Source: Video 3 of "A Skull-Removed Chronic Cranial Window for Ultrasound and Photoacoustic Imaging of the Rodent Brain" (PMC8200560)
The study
The authors remove the top of the skull of mice, suture the scalp back over the opening and let it heal, then image the brain through the scalp with ultrasound and photoacoustic methods. The main strain described is the CD-1 Nude mouse.

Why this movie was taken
It is one of six functional recordings (midbrain or hindbrain plane; no stimulation, left or right forepaw). Here the right forepaw of a mouse under 1% isoflurane is nipped with tweezers. One coronal plane, labelled midbrain, is filmed by ring-array photoacoustic computed tomography with 850 nm light; no label or dye in the brain is described, and the authors use the signal to follow blood. Grayscale: structural photoacoustic image. Black-red-yellow-white overlay: relative signal change against images without stimulation (ΔPA/PA, 0 to 16%). Laser 10 Hz; frames with breathing motion were removed. No clock is printed; stimulus timing within the movie and which image side is the animal's left are not stated. Scale bar 3 mm.

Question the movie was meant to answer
Does the photoacoustic signal in this plane change with right forepaw stimulation, and if so where and how does it vary over time?

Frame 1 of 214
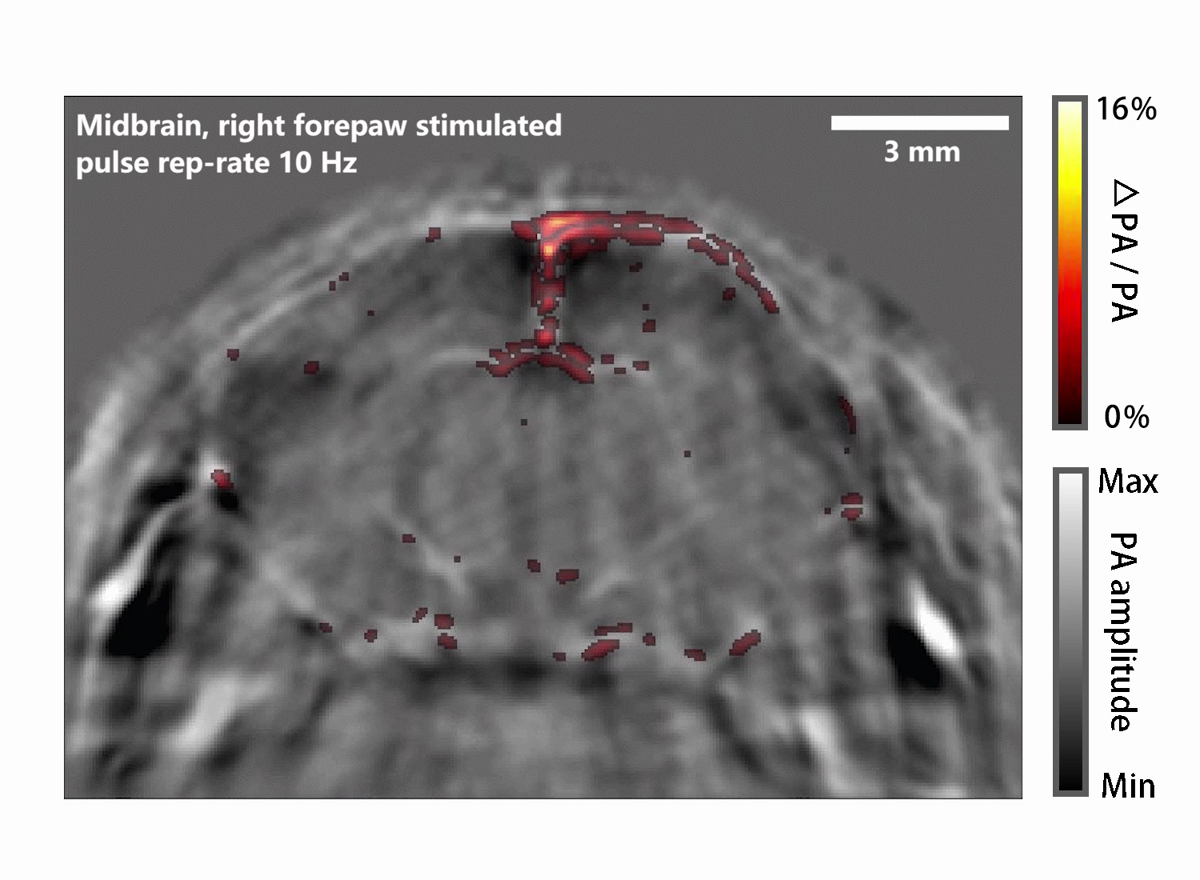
This is the living brain of a lightly anaesthetized mouse, cut in coronal section: two hemispheres under healed scalp, with vessels over the cortex and in the midline fissure between them. Haemoglobin in red cells most likely supplies the contrast. At 850 nm oxyhaemoglobin absorbs more than deoxyhaemoglobin, so a rise can mean more blood, more oxygenated blood, or both; neuronal firing is not seen directly.

Touch and pain signals from the right forepaw mostly cross to the left thalamus and somatosensory cortex. Active neurons and astrocytes there normally dilate local arterioles within a second or so, and the extra oxygenated blood drains into surface veins. The nip tests whether such a response appears in this plane.

Already in this first frame the blood signal is above baseline, most strongly where the midline meets the dorsal surface, probably the superior sagittal sinus, at roughly 10%. Weaker rises follow the fissure to an arched structure at its base and spread over the dorsal surface of one hemisphere only, while deep tissue shows only scattered specks. This one-sidedness would suit a lateralized response, but neither the animal's left nor the stimulus time is known. Spontaneous fluctuation, a blood-pressure response or slight movement of bright vessel edges could also contribute.

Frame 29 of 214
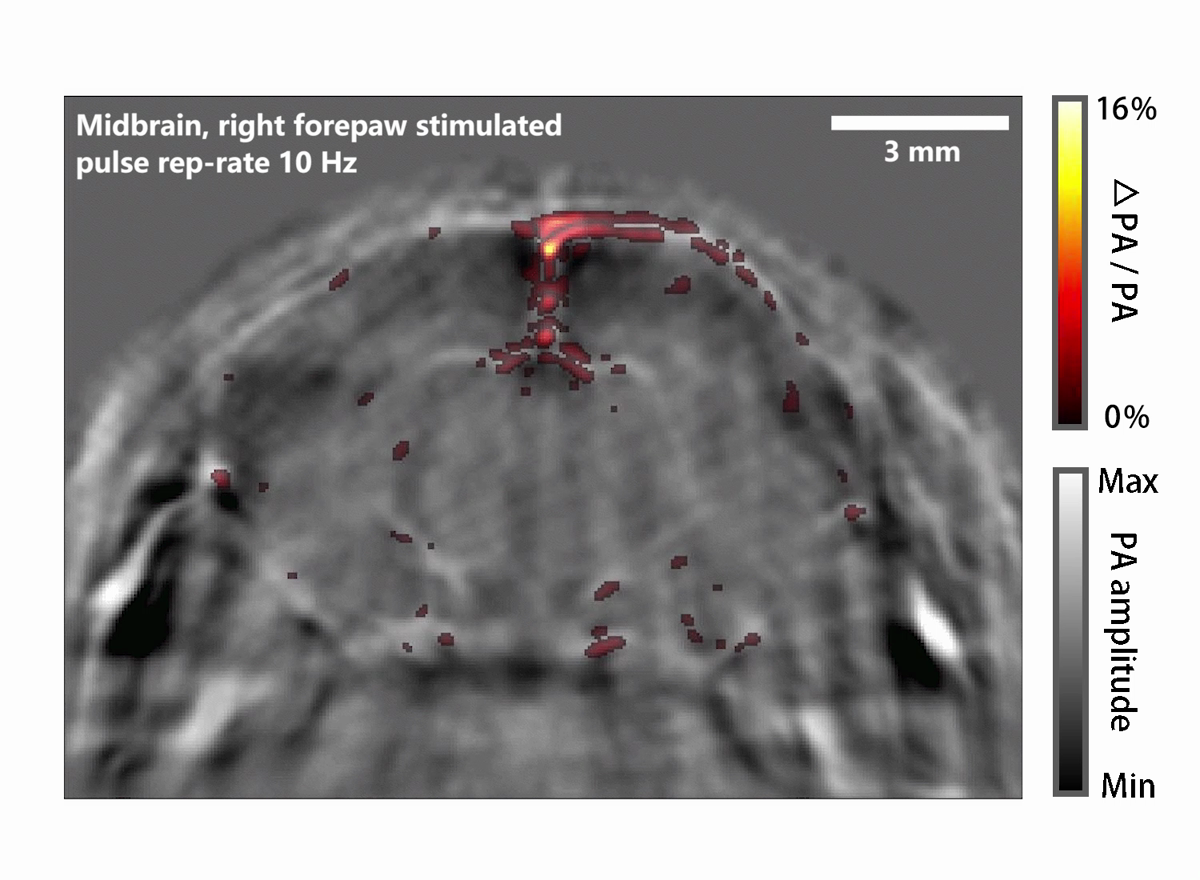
The blood signal did not hold steady between these two similar-looking moments; it swung repeatedly. The presumed superior sagittal sinus fell to about 2–3% four times, at frames 7, 12–15, 21 and 26, and rebuilt in nearly the same pattern each time. The returns differed in height: about 10% at the point just below the sinus at frames 10 and 29, but only 7–8% at frames 18 and 23. The stronger returns reached further along the outer dorsal surface of the same hemisphere, so the reach of the rise probably follows its strength and the display threshold, rather than blood spreading outward.

Sinus, fissure, arched structure and most skull-base spots fell together, which points to a shared cause. Each image is held for two or three movie frames; if each is one laser pulse, a fall takes about a tenth of a second, whereas local vessel dilation usually takes seconds to subside. A breath or pulse shifting vessels or venous filling, or a change in delivered light, fits better, though removed breathing frames may hide a longer gap. The one-sidedness returned each time, so it is reproducible, but these common drops weaken it as evidence of a forepaw response. Deep tissue still shows no coherent rise.

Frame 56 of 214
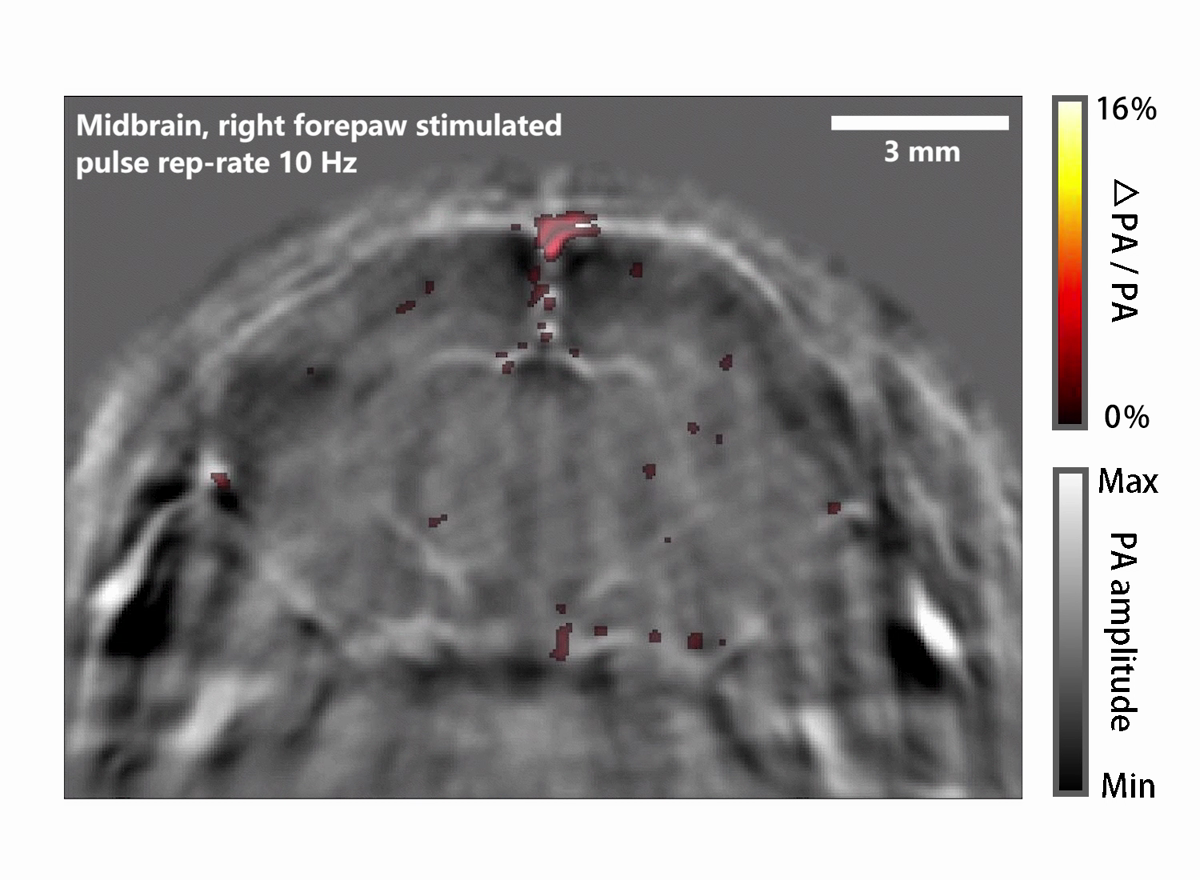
The blood signal keeps swinging, now between near-baseline and its highest level so far, with intermediate levels on the way. It fell, returned more strongly at frame 34, sank through an intermediate level to about 2–3% at frames 40–43, then stayed high for three successive images before dropping again. A weak rise at the presumed superior sagittal sinus is now most of what remains. Each return brings back the same sinus, fissure vessels, arched structure and one-sided dorsal surface. Some skull-base spots also recur with them, which suggests vessels there share the fluctuation, whereas most specks in the deep tissue change place and look like noise.

If each image is one pulse, successive pulses can differ by most of the range. A forepaw-driven arteriole response would normally rise and fade over seconds, so the swings themselves more likely reflect breathing or heartbeat shifting vessels or venous filling. In other mice under similar isoflurane the heart beats about 400 times a minute [PMC7283916], too fast for 10 Hz sampling to follow. Changing light delivery remains possible. A slower forepaw response could still lie beneath these swings, but none is distinguishable here.

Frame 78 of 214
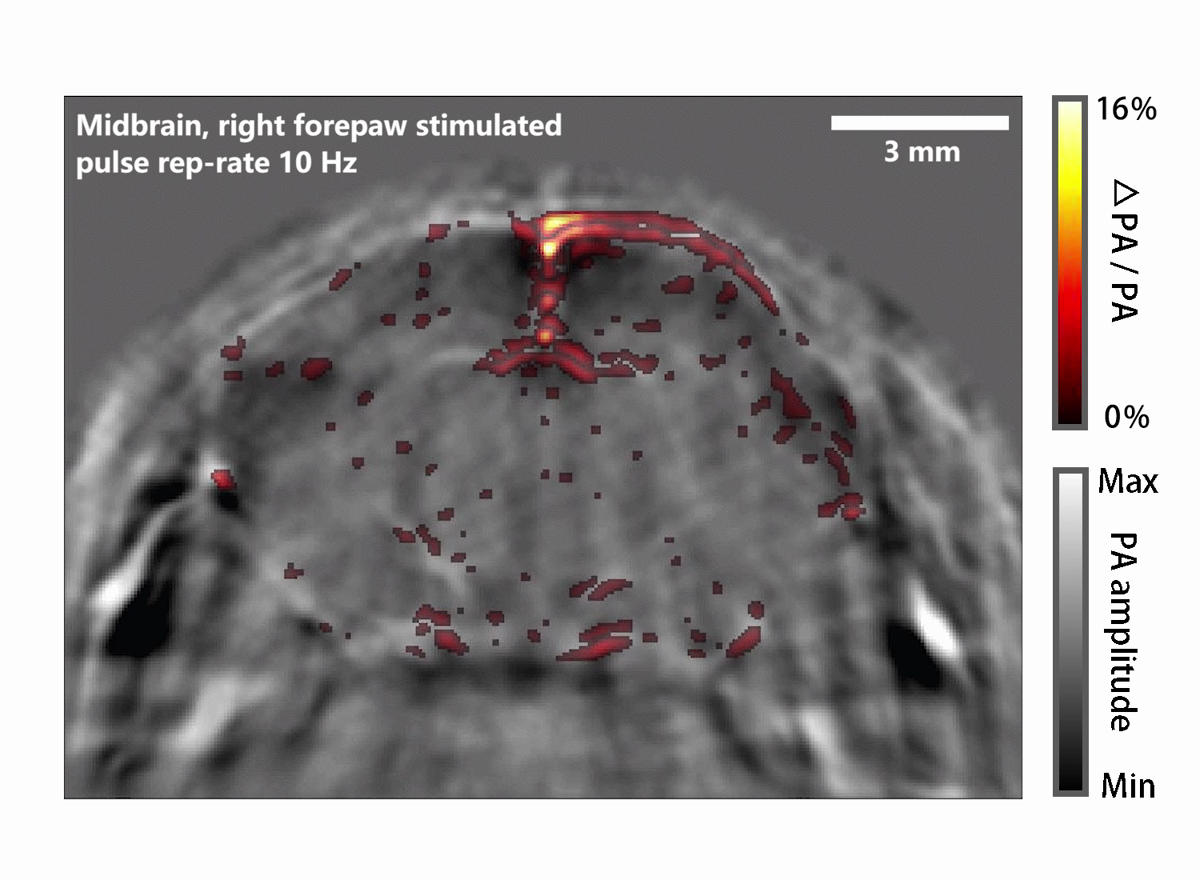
The blood signal has jumped to its strongest level so far after a run of weak and intermediate levels. It rose modestly, to 8–9% just below the presumed sinus, sagged in steps to about 3% at frame 70, partly recovered and sagged once more, then surged almost everywhere at once. The sinus now reaches roughly 13–15%, the fissure vessels and arched structure light up, and the rise runs far along the same hemisphere's dorsal surface. Scattered patches appear at that hemisphere's outer edge and near the skull base.

The surge came between two successive images, a tenth of a second if each is one pulse, fast for arterioles dilating to local neuronal activity. Midline and skull-base vessels rose too, so a shared cause remains likelier: a breath or pulse shifting vessels or venous filling, or changed light delivery. A nip-evoked blood-pressure rise or flinch could contribute. The outer-edge patches might include a lateralized cortical response, but one brief surge cannot establish that; persistence over seconds would help.

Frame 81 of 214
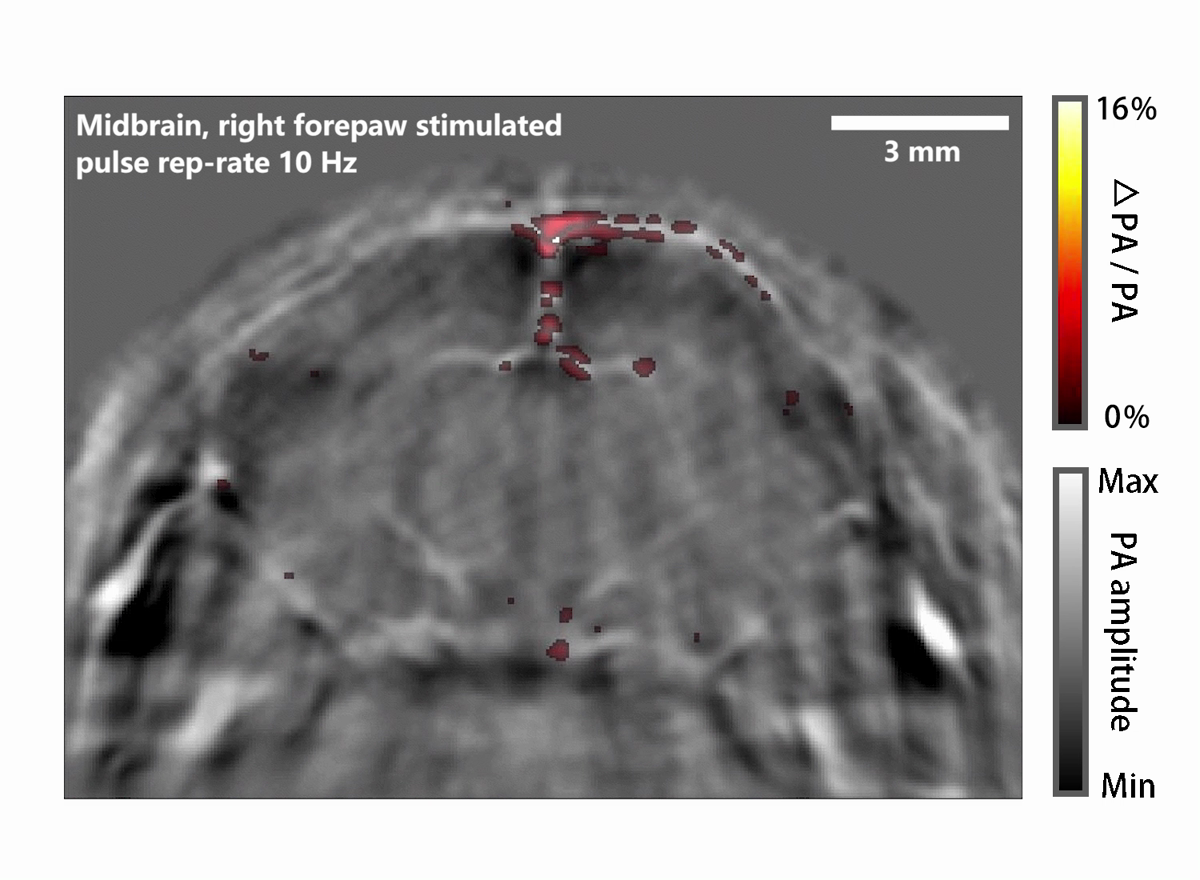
The surge was brief: blood signal fell in a single step across nearly the whole section. The presumed sinus dropped from about 13–15% to roughly 5%. Fissure vessels, part of the arched structure and a broken line along the same dorsal surface stay modestly raised. Most patches at that hemisphere's outer edge and the skull base vanished, so they fail the persistence test for a sustained cortical response. Several had lain over what look like vessels, suggesting changes in vessel signal rather than in active tissue.

The surge therefore occupied a single image, held for three movie frames like most others here, including its random specks. If that image is one laser pulse, rise and fall each took about a tenth of a second, unless removed breathing frames hide time. Arterioles rarely relax that abruptly, so vessel movement, fluctuating venous filling or changed light delivery still fits better than a forepaw-driven response.

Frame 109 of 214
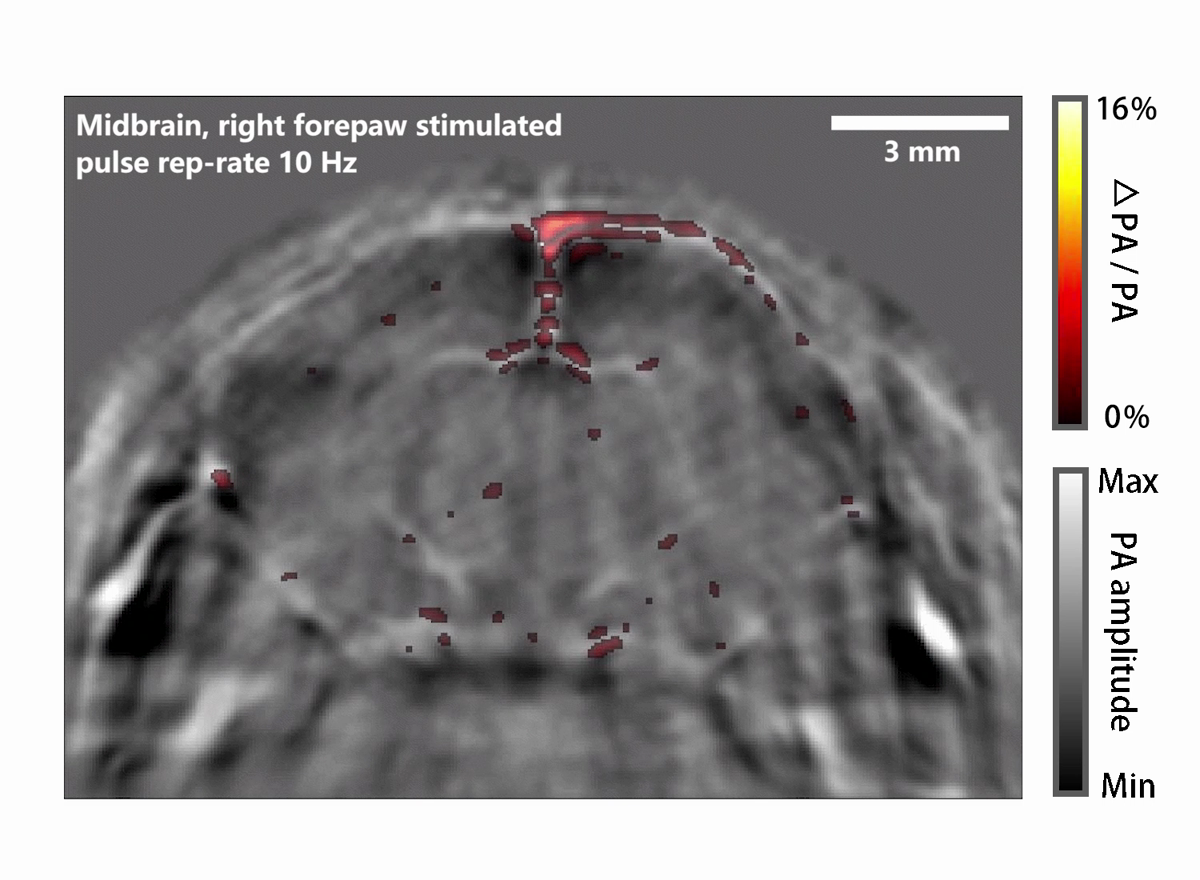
The blood signal went through two further swings. It climbed to roughly 12–13% at the presumed sinus at frame 89, fell nearly to baseline for three images, then rebuilt in steps to a second peak of about 10% at frame 106, before easing to 7% now. At both peaks the fissure vessels, both arms of the arched structure and the same dorsal surface rose together, and all shrank together at the trough. Several outer-edge patches on that hemisphere came back with the high phases, so they recur but follow the shared fluctuation rather than persisting independently as a sustained cortical response would.

Some skull-base vessels are less tightly coupled to the midline: a patch there stood out just as the sinus faded, and spots slightly to one side returned as it recovered. Uniformly brighter or dimmer light would not easily do that. Near the sinus, the rise forms parallel bands with a gap between them, as expected if vessel walls shift or widen slightly, or if the brain lies in a slightly different position from the unstimulated images it is compared with. Breathing or pulsatile venous filling is therefore probable; a forepaw-specific response remains undemonstrated.

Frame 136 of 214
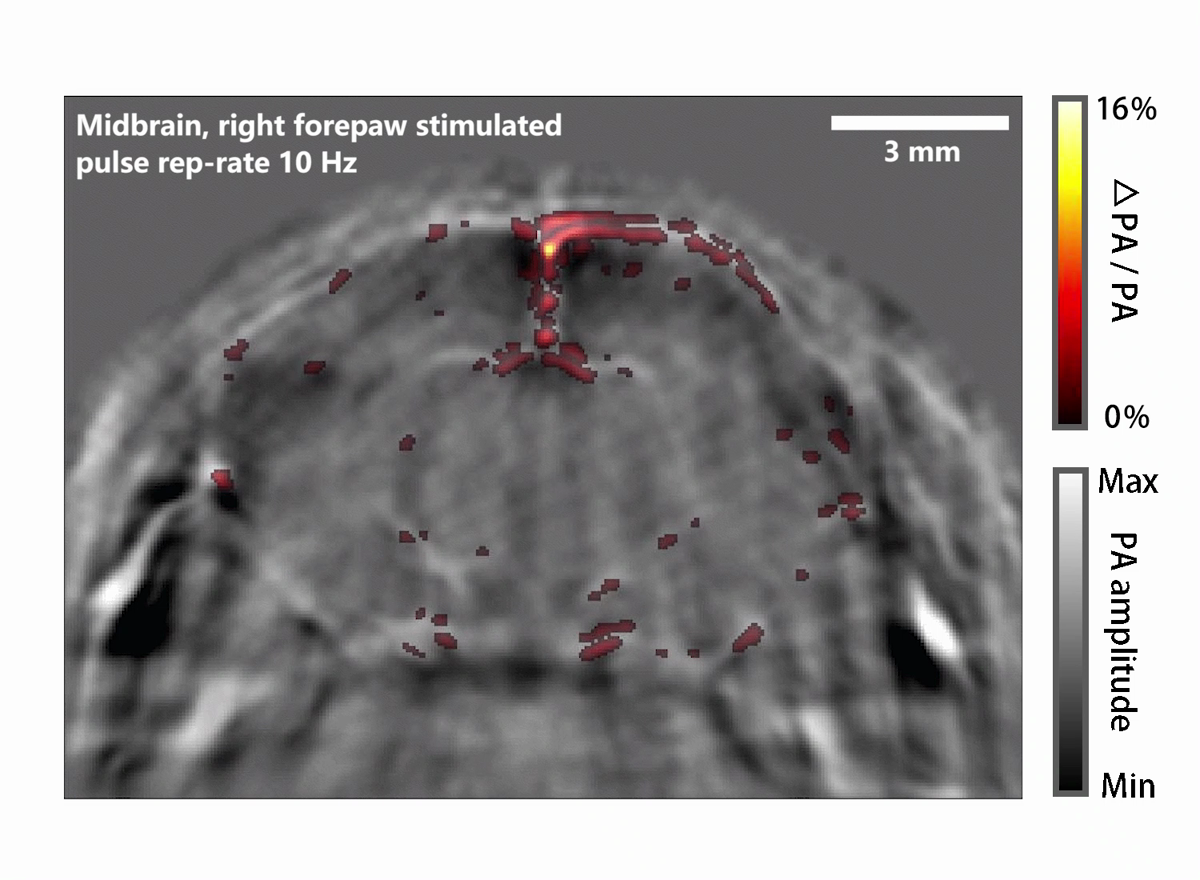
The blood signal swung again, but it also changed its distribution, so more than one process is probably at work. After a brief rise, the sinus stayed raised while the fissure vessels and skull base weakened and the tissue beside the upper fissure brightened. The original pattern then returned strongly, collapsed and rebuilt, with the hottest point now just below the sinus, at roughly 10–12%. A rise that moves from a vessel to its flanks suggests slight displacement or altered vessel calibre rather than dimmer light alone.

One patch in the outer cortex of the more active hemisphere persisted through seven successive images while the fissure weakened and recovered, then vanished in the collapse; only smaller specks are there now. It could be a local blood-volume rise, but a patch at a comparable place in the opposite hemisphere grew alongside it and reached a similar size, about 0.2 square millimetres. Both lie where the resting signal is weak, which inflates a percentage change. That bilateral behaviour suits systemic blood pressure or movement better than a purely contralateral forepaw response, although sensory responses can be bilateral.

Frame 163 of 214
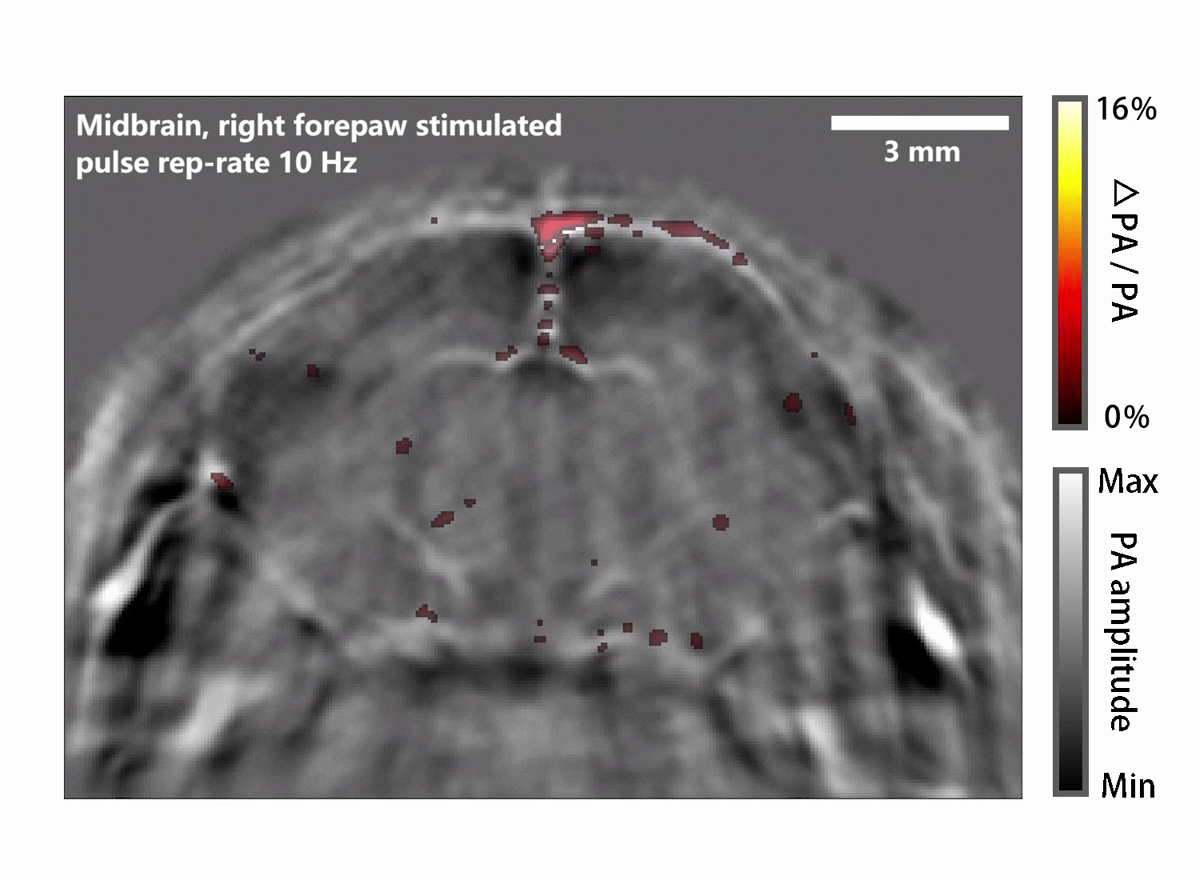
The blood signal first sagged at frame 142, then held a comparatively long raised phase of five images, with the presumed sinus near 8–10%, before settling at about 5% with only broken remnants along the fissure and dorsal surface. Within that phase the point just below the sinus twice fell to about 4% while the sinus itself stayed high, recovering in between. Skull-base and outer-cortex patches were strongest when both were raised. That recurring change of balance suggests vessels passing through repeated positions or filling states, as breathing or pulse would produce.

One arm of the arched structure, in the more active hemisphere, stayed raised as the fissure faded, then lost most of its signal too. That lag may be local drainage, but it is too brief to assign to the forepaw. The outer-cortex patch grew and vanished again.

In mice, forepaw somatosensory cortex usually lies forward of midbrain level; even 2 mm behind bregma the cortex imaged in other work was mainly visual [PMC7283916]. Its absence here would not exclude a response elsewhere; this plane may show mainly draining veins.

